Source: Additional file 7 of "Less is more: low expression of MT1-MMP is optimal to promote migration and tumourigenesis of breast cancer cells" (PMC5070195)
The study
The authors made human MCF-7 breast cancer cell lines that stably express different levels of MT1-MMP, a membrane protease that can cut extracellular matrix, and compared matrix degradation, migration, viability and behaviour in 3D culture and chick embryos.

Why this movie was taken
It shows how migration was measured automatically, using one example, the C2 line (medium MT1-MMP expression; the same recording as Additional file 5, control medium with 0.1 % DMSO). Top row: overlay, zsGreen channel (green, fills the cells), and Alexa594-labelled gelatin coating the coverslip (red; loss of red signal reports gelatin degradation). Bottom left: cell outlines from the ADAPT plugin for ImageJ, run on the zsGreen channel. Bottom right: trajectory visualization of individual cells from their initial point of tracking. Widefield fluorescence, 10x, one frame every 10 min; printed clock 00:00 to 19:40 (h:min). Scale bars 100 µm; the bar is drawn longer in the trajectory panel.

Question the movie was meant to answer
How far do individual cells move over about 20 h, and does the gelatin beneath them change?

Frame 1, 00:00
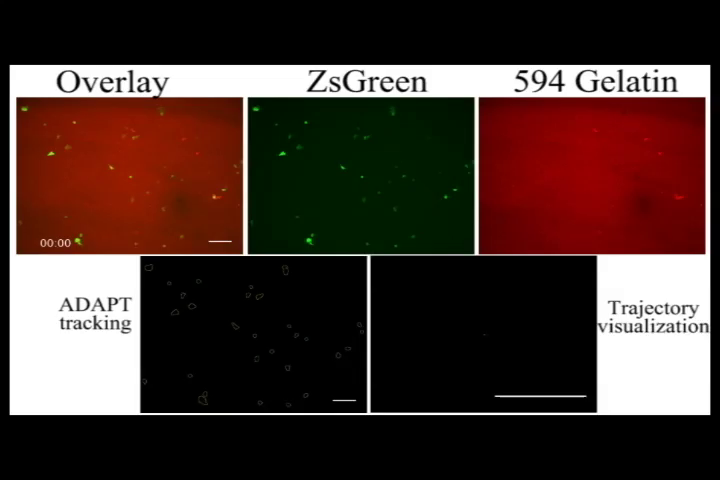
These MCF-7 cells are epithelial breast cancer cells that normally make little or no MT1-MMP, so most of the surface protease in this C2 line should come from the introduced gene. From other work, MT1-MMP sits in the plasma membrane with its catalytic domain outside. Vesicles deliver it to adhesions and invadopodia on the cell's underside, where it cuts collagen and gelatin and can activate pro-MMP-2. Migration also needs actin-driven protrusion, adhesion and rear retraction, so a cell could degrade matrix without travelling far, or the reverse. This recording follows both in the DMSO control, with no inhibitor blocking the protease.

At the start, the cells are sparse, mostly single or in small groups, giving them free matrix to move into. Some are compact and others angular or elongated, suggesting that at least some have attached and spread. Their zsGreen levels vary, probably through expression and cell thickness; this does not measure MT1-MMP. The gelatin is largely continuous, without clear cell-shaped holes or tracks. The broad, diffuse dim patch matches no single cell's footprint and is more likely uneven coating or illumination. A few bright gelatin spots, one beside a zsGreen-positive cell, may be aggregates or cell-associated gelatin. Trajectories have only their common origin, so motility is still unknown.

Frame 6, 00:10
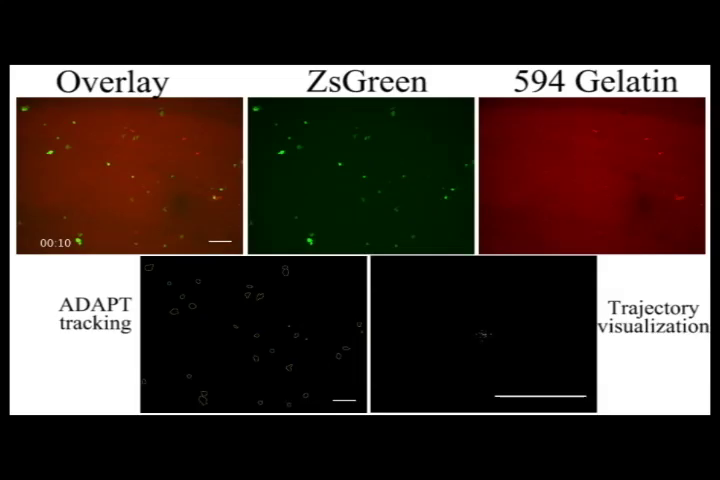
The cells are remodelling their shape within the first ten minutes, but this has not yet become sustained migration. Two of the brightest zsGreen cells show it: the angular cell loses its triangular outline and becomes more compact, and the elongated one shortens and rounds up, shifting slightly toward its upper end. Actomyosin contraction with release of adhesions at one edge probably drives this. Partial rounding in response to the start of imaging is another possibility.

The trajectories now spread in several directions around their origin, mostly within about 10 µm, so the population shows no common heading. Contraction alone can shift a cell's centroid, so some of this may not be true translocation.

The gelatin dims across the whole field, including cell-free areas, without new cell-shaped holes. That pattern fits bleaching or an illumination change rather than MT1-MMP proteolysis, which should begin beneath cells. The bright gelatin spots stay put, which fits matrix aggregates better than cargo on moving cells.

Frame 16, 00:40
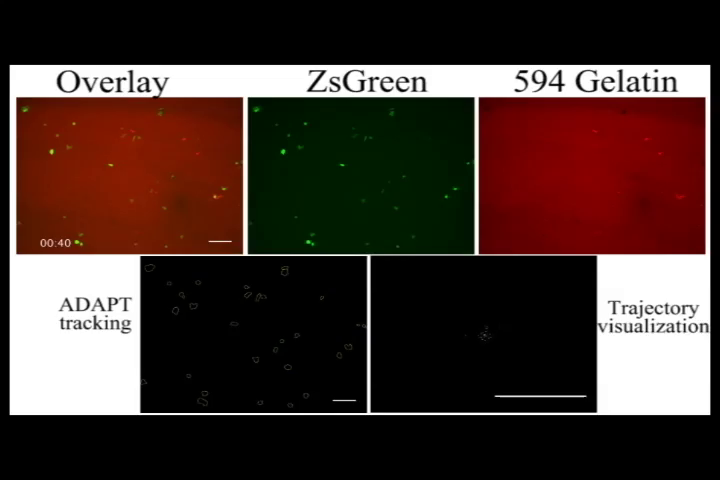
The cells are still reshaping around their attachments more than travelling. The bright zsGreen cell in the upper-left group goes from elongated to upright and compact within ten minutes, then stays nearly in place. By contrast, the central single cell stays round until 00:20, then lengthens sideways, moving its centre by roughly 10 µm. This is probably actin-driven protrusion and respreading, but whether its rear will follow is unclear. The bright lower cluster now resolves into two unequal lobes, which could be neighbours separating; without visible rounding or cleavage I would not call it division.

One small, weak zsGreen object vanishes from its place by 00:20, perhaps a loosely attached cell or debris floating away. Most trajectories stay within about 10 µm in mixed directions, with one reaching about 20 µm, so no common heading has appeared.

The gelatin regains brightness everywhere, so the earlier dimming was mainly illumination or focus fluctuation, not bleaching. Against that recovery, a first small dark spot stands out by 00:40 beneath the top-edge cells, with a fainter one at the upper-left corner cells. Local MT1-MMP proteolysis within the first hour would explain spots confined to cell positions, although shading cannot yet be excluded. Finer degradation under other cells would be missed at 10x.

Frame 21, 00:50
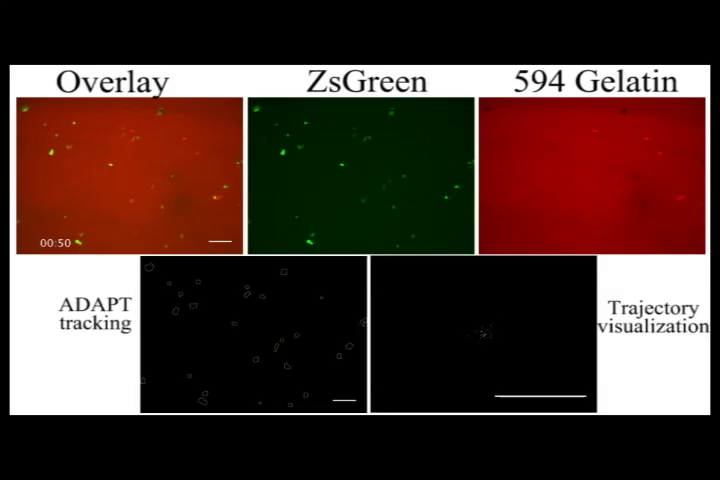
The cells are still extending and contracting around fixed positions, without committing to a direction. The central single cell, which had lengthened sideways by 00:40, is compact again, with its centre almost unmoved. Its extension therefore did not become a sustained step during this interval. Probably the new protrusion failed to form stable adhesions and actomyosin pulled it back, although rear retraction after a small advance could look similar.

The two members of the bright lower cluster lie against each other again, their outlines running together into one elongated body. They are best read as two neighbouring cells in shifting contact, neither fusing nor dividing.

Most trajectories remain within about 10–15 µm, still without a common heading, and changes in the outlined cell area could account for part of that spread. The gelatin brightens across the whole field while its bright aggregates stay put, which is again illumination or focus. The small dark spots beneath the top-edge and upper-left corner cells persist through that brightening, which favours real local proteolysis over shading.

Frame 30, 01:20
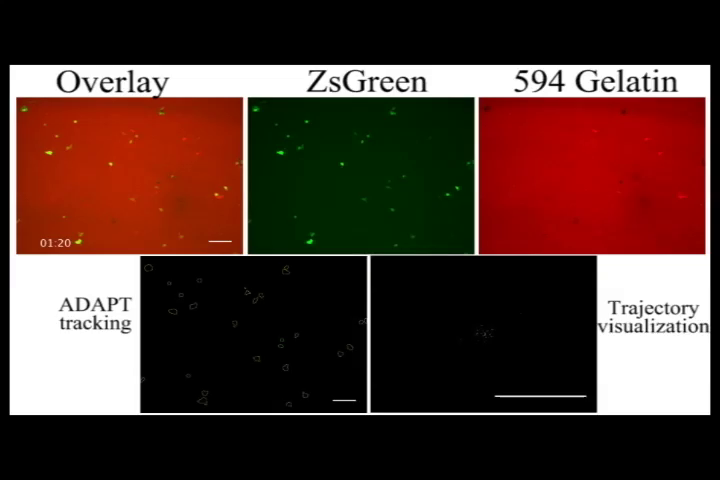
A few cells now begin to reposition, while most keep reshaping in place. The bright cell in the upper-left group stays compact until 01:10, then stretches sideways into a wedge by 01:20, its centre shifting about 10 µm. This is probably renewed actin-driven protrusion, though its rear has not clearly followed. The central single cell remains compact, so its failed extension has not restarted. In the upper central group two touching cells come apart by 01:20 and head in different directions, which regroups the outlines. Most trajectories stay within about 10–15 µm; faint outliers reach roughly 25–45 µm.

Small dark gelatin spots are also multiplying. One sharpens beneath a weak zsGreen cell right of centre, which fits local MT1-MMP proteolysis but could also reflect shading or focus. Another appears where no zsGreen cell is visible, so dark spots alone do not identify the cell that made them.

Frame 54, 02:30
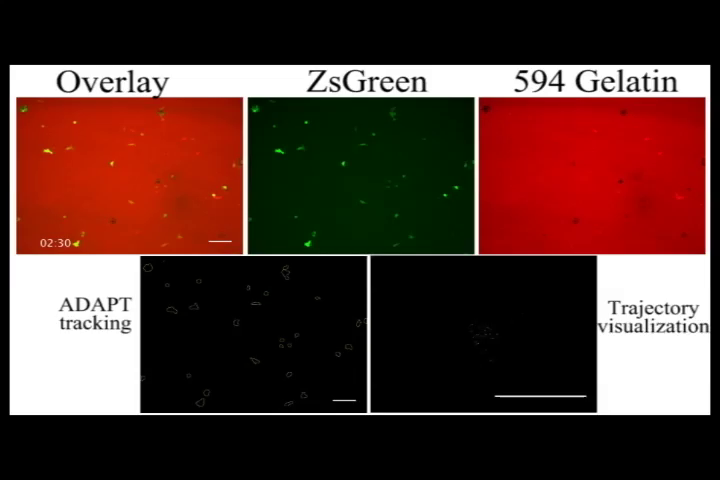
Several cells now appear to be clearing gelatin locally while moving only short distances. Spots beneath the upper-left corner, top-edge and weak right-of-centre cells stay fixed and become more distinct as the surrounding gelatin brightens, which makes shading or a focus shift less likely. A faint spot also emerges under the central single cell, which has re-extended almost in place. MT1-MMP delivered repeatedly to the same adhesions or invadopodia would probably do this; in other work, its turnover at invadopodia takes tens of seconds to minutes and is needed for effective degradation [PMC3667784]. Two other spots lie where no zsGreen is visible. Both were absent at the start and are growing, so cells with undetectable zsGreen are more likely than defects in the coating.

The upper central group disperses, its members shifting by roughly 15–20 µm, while the bright upper-left cell remains extended near its starting point. Most trajectories still fall within about 20 µm, with an outlier beyond 30 µm and no common heading. The two lower-cluster cells keep touching and parting, as neighbours in loose contact would.

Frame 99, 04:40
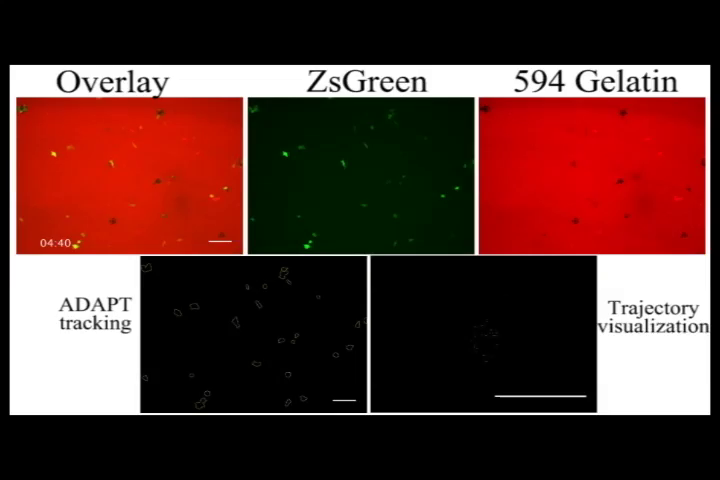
The bright upper-left cell now completes a true migration step. It pulls in its trailing end after 02:50, re-extends, and by 04:40 its rear lies about where its front had been, a shift of roughly 25 µm. Protrusion, firm front adhesion and actomyosin-driven rear release probably explain this. The central cell instead swings upright in place and elongates, and from 04:20 a second, rounder zsGreen body lies against its flank, probably another cell settling there. Most trajectories remain within about 20–25 µm without a common heading.

One member of the top-edge group becomes a bright ball by 03:50, appears as two small bodies at 04:20, and flattens by 04:30. That sequence fits mitotic rounding, cleavage and respreading.

Established gelatin spots stay fixed and look larger and more distinct, including the one under the central cell, which fits repeated MT1-MMP activity at one site. The cell that stepped leaves no visible cleared track. It may have low surface protease, or may not stay long enough at one place for loss to show at 10x.

Other small, bright zsGreen bodies appear briefly, probably loose cells drifting through; tracking them could create false outliers. The lower cluster buds and reabsorbs a lobe, which fits shifting contacts better than division.

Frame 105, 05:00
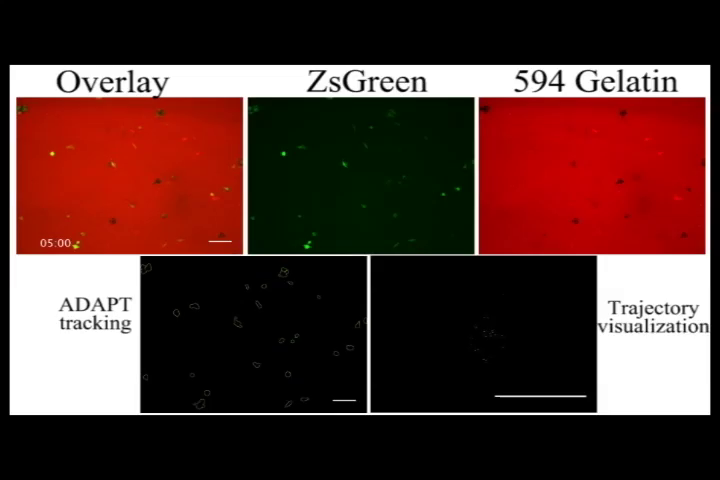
The bright upper-left cell follows its migration step by contracting. It keeps its irregular, spread shape through 04:50, then draws into a compact, nearly round body by 05:00, with its centre moving less than about 10 µm. Actomyosin tension has probably overcome its weaker adhesions, so it is between steps. Rounding before mitosis could look the same, but only a lasting round phase followed by two daughters would show that.

The central bright cell lies diagonally by 05:00, and the weaker zsGreen cell that settled against it shows beside its lower end. Part of the apparent pivot is therefore two overlapping cells changing position against each other. The gelatin spot beneath them stays put, so both are now moving over an already depleted patch.

Most trajectories still lie within about 25 µm without a common heading. The gelatin dims slightly everywhere, including cell-free areas, which points to illumination; established spots do not measurably enlarge. Twenty minutes is probably too short to see further proteolysis at 10x.

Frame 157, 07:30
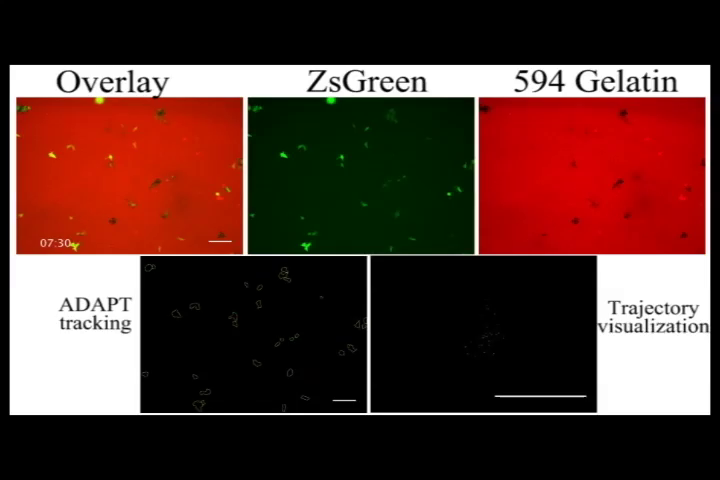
Proteolysis now follows a moving cell edge. The weak zsGreen cell right of centre stretches away from its established gelatin spot, and by about 05:30 a dark extension is visible on the same side, later reaching roughly 25 µm. MT1-MMP is probably being carried to new adhesions or invadopodia as the cell advances. Fainter loss also becomes distinct beneath a previously unmarked cell at lower centre, so clearing starts at different times in different cells.

The two central cells part. The brighter one moves roughly 25–30 µm upward between 05:00 and 07:00, and the weaker one slides into the site it leaves. The gelatin spot stays behind, which supports lasting matrix loss over shading.

One bright lower-cluster cell rounds up by 06:00, stays round for about 20 min, and by 06:30 two bodies lie in its place that respread by 07:00. Only this sequence of rounding, splitting and respreading makes it a probable division. The bright upper-left cell's brief rounding gives no daughters, so that remains contraction.

Most trajectories still lie within about 30 µm in mixed directions. A large, bright cell or clump comes in over the top edge; no gelatin loss appears beneath it. In the upper central group, a bright gelatin strand shrinks to a compact spot around 06:20–06:40 as a cell touches it, probably because the cell pulls it in.

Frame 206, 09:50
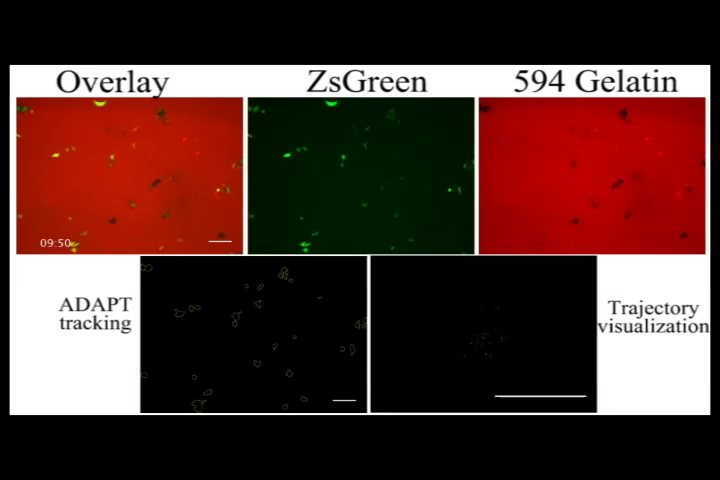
The lower-centre cell, whose gelatin loss was only faint at 07:30, is degrading more matrix beneath itself. Its spot gradually becomes darker and branched under a cell that barely moves. MT1-MMP probably acts at several adhesions or invadopodia as the cell extends and withdraws protrusions. A neighbouring spot to its right also gains a small lobe, and the top-edge gap grows by about half, while the cleared extension right of centre persists and becomes more irregular. The gelatin dims everywhere late in the interval, so only these local changes support proteolysis.

Migration remains slow: the bright upper-left cell repeatedly reshapes and shifts about 15–20 µm toward its neighbours, still without a cleared track. The arched neighbour resolves into two bodies by about 09:10 as the thin bridge between them gives way. Neither rounds up first, so two overlapping cells pulling apart fits better than division. Most trajectories remain within about 30 µm, but ADAPT loses some outlines of weak zsGreen cells, so strongly degrading, dim cells may be undercounted.

The large top-edge body turns at 09:40 from a broad disc into a crescent with its convex side facing into the field, probably by drawing in one side while the other stays spread.

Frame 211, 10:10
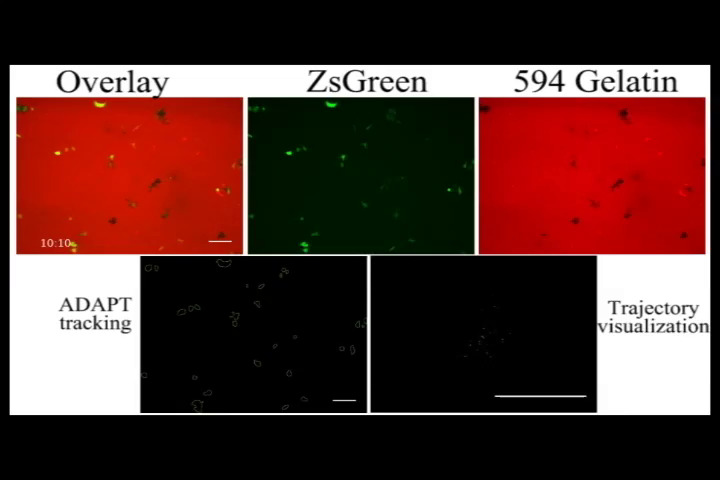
The bright upper-left cell takes another short step by contracting. It draws from an elongated body into a compact one over 20 minutes, while its centre moves about 10 µm toward its neighbours. Actomyosin tension has probably pulled in its weaker, trailing attachments, as in its earlier cycles of spreading and contraction. The lower cluster also loses its angular extensions and becomes two rounder bodies, so contraction is not confined to one cell.

The established gelatin gaps keep their positions and shapes, including the branched patch at lower centre and the extension right of centre. The gelatin brightens everywhere, which is illumination, and 20 minutes is probably too short for new proteolysis to show. The large top-edge body still has no visible loss beneath it.

ADAPT now outlines that body but traces only small parts of the weak, degrading cell near it, although its zsGreen persists. Some centroid shifts may therefore be segmentation changes. Trajectories remain short, mostly within about 30 µm.

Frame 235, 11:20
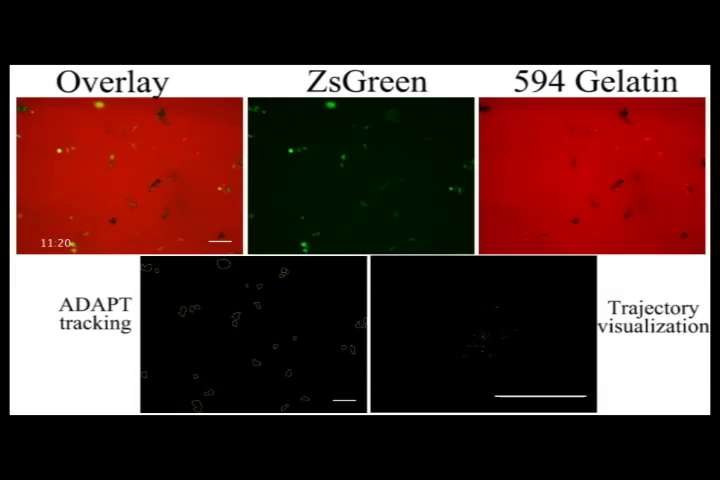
The bright upper-left cell goes through another full cycle of spreading and contraction. It re-extends by 10:30, becomes wedge-shaped by 11:00, then rounds into its smallest, most regular outline yet by 11:20. Its centre shifts only about 10 µm, so much of its protrusive effort goes into reshaping. Actomyosin tension probably released its adhesions; early mitotic rounding is possible, but earlier rounding produced no daughters. The large top-edge body also changes from a crescent to a compact oval, still with no visible gelatin loss beneath it.

Near the right edge, the curl of bright gelatin beside a zsGreen-positive cell stretches out at about 10:30 and is drawn up between that cell and its spread neighbour by 11:00, then looks fainter at 11:20. Aggregates elsewhere stay where they were, so the cells are probably pulling on loosened matrix. Cutting or internalisation could add to the fading, but I cannot tell them from focus.

Proteolysis continues slowly. Over 70 minutes the top-edge and lower-centre gaps each gain roughly a seventh in area, while most other gaps barely change. Most trajectories remain within about 30 µm, a few reaching 35–40 µm, without a common heading.

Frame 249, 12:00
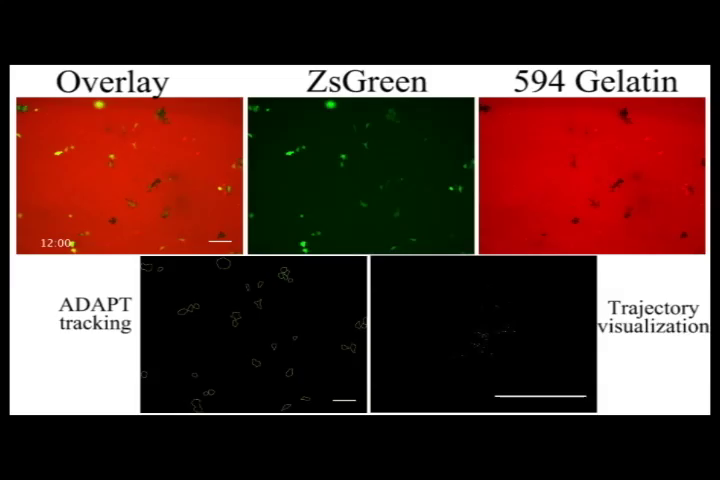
The bright upper-left cell respreads at once, so its round shape at 11:20 was another contracted phase rather than lasting mitotic rounding. It becomes triangular by 11:30, upright by 11:40, compacts again, then stretches sideways to about 35 µm by 12:00, with its centre moving only about 10 µm. Actin protrusions are probably testing different directions while adhesions on other sides hold. Its outline now touches its neighbour's, so cell–cell contact may also restrain it. The top-edge body becomes rounder and broader, with a thin rim around its bright centre, so it is probably spreading again; no loss is visible beneath it.

Most gelatin gaps gain little over 40 minutes as the whole field brightens. The exception lies beneath the spread cell near the right edge, where the dark patch grows by roughly a third. The gelatin curl now sits beside that patch, where it was drawn earlier, so it has been displaced rather than lost.

Most trajectories remain within about 30–35 µm, with one near 45 µm. Several weak zsGreen outlines split or merge, so small displacements remain uncertain.

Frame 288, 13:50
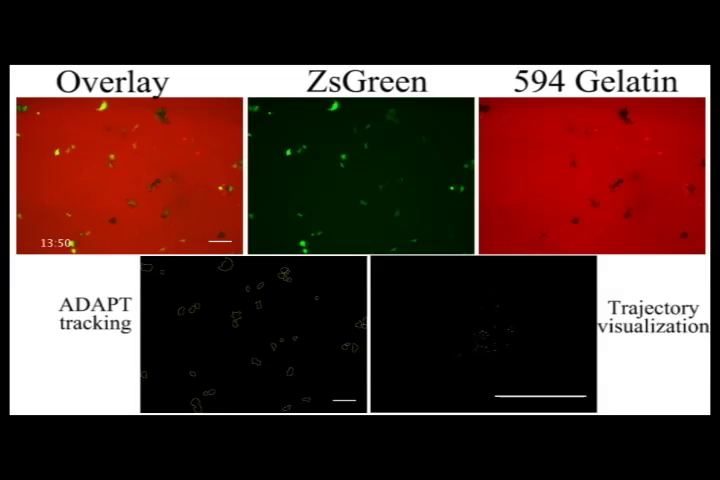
The large top-edge body polarises and takes a step. It stays broad and disc-like until 12:50, indents by 13:10, and by 13:20 is a sharp crescent that holds through 13:50, while its centre moves roughly 15–20 µm toward the convex side. That direction fits a single large spread cell, though I cannot exclude a clump: its rear is pulled in by actomyosin while the broad, convex front keeps advancing. Its crescent at 09:40 also faced the way it was shifting. No gelatin loss appears beneath it, so adhering, spreading and moving do not guarantee visible proteolysis.

The bright upper-left cell compacts, extends into a wedge around 12:50–13:10, contracts by 13:30, then stands upright. Its outline now separates from its neighbour's, but its centre moves only about 10 µm, so contact alone does not explain its confinement. Above the lower cluster, a small, round, loosely attached cell becomes a pair of smaller bodies at 13:50, probably by dividing.

Although the whole field dims, some gelatin gaps clearly enlarge relative to their surroundings: the top-edge gap by about a fifth and the one beneath the spread right-edge cell by more than half. Most trajectories remain within about 30 µm, in mixed directions.

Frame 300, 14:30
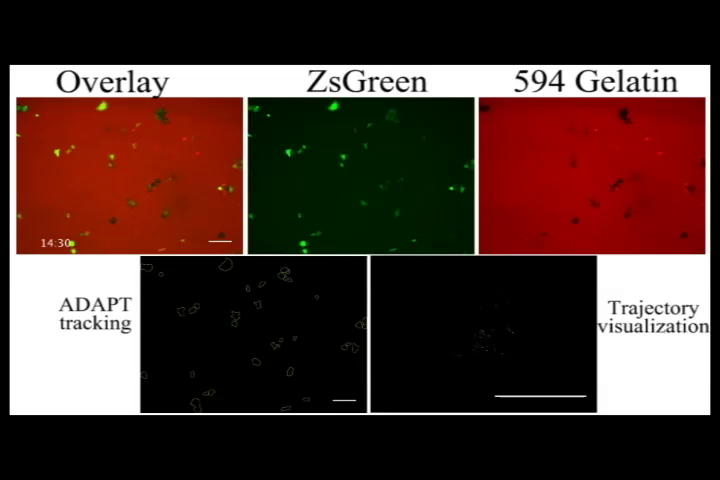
The large top-edge body gives up its crescent shape as its drawn-in side spreads out again from 14:00, leaving a blunt, angular form by 14:30 while staying nearly in place. Its step is over, and renewed spreading at the former rear probably follows the release of contraction there. The gelatin beneath it still looks intact.

The farther neighbour of the bright upper-left cell changes more abruptly. Spread and angular at 14:20, it becomes a bright, smooth ball at 14:30. Mitotic rounding is likely, since a cell that loosens most of its adhesions thickens and brightens, but contraction can look the same until daughters appear.

The bright upper-left cell itself compacts by 14:00, stretches upright by 14:10, then widens at its upper end into a triangle by 14:30. Protrusions have probably spread at that end while the narrow lower end remains attached, but its centre moves only a few micrometres, so this is not yet a step.

The top-edge gelatin gap grows by nearly a tenth and the right-edge gap by more than that, so proteolysis continues, while other gaps look steady as the field brightens and dims. Most trajectories remain within about 30–35 µm without a common heading.

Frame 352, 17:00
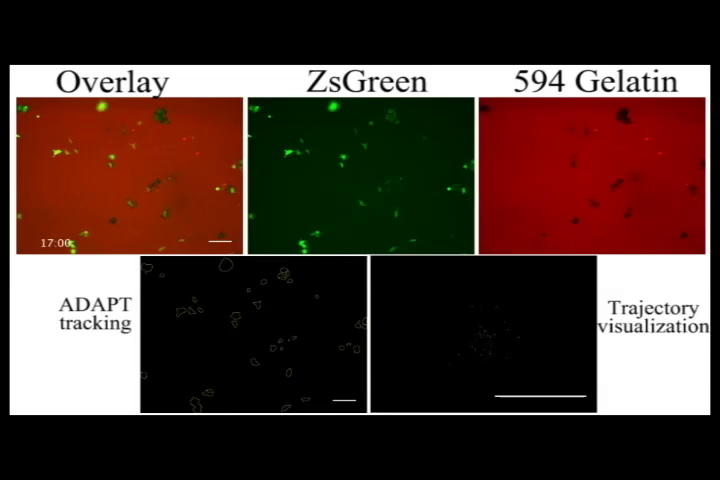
Cells are dividing on the gelatin. The rounded neighbour of the bright upper-left cell remains a ball at 14:40 and is two small round daughters at 14:50. They elongate by 15:00 and move apart, one going upward by about 25–30 µm by 17:00 and the other to the right. Below the right-of-centre gap, a weak zsGreen cell rounds into a bright ball from 16:00 to 16:30, then shows two lobes at 16:40 and respreads, which is probably another division. The cleared gelatin there stays dark while the cell is rounded up off it, so the gap is not shading by a spread cell.

The bright upper-left cell does not divide. It becomes star-shaped by 15:40, flattens sideways by 16:00 and carries several pointed extensions at 17:00, roughly in place, probably because protrusions attached on several sides pull against each other. A brighter pair above the lower cluster is a loose doublet that drifts in at 14:50 and sticks. The top-edge body spreads to its broadest yet, with no visible gelatin loss beneath it.

The top-edge gap gains about a quarter in area, the right-edge gap also grows, and loss beneath an elongated upper-central cell becomes distinct. Most trajectories stay within about 40 µm, in mixed directions.

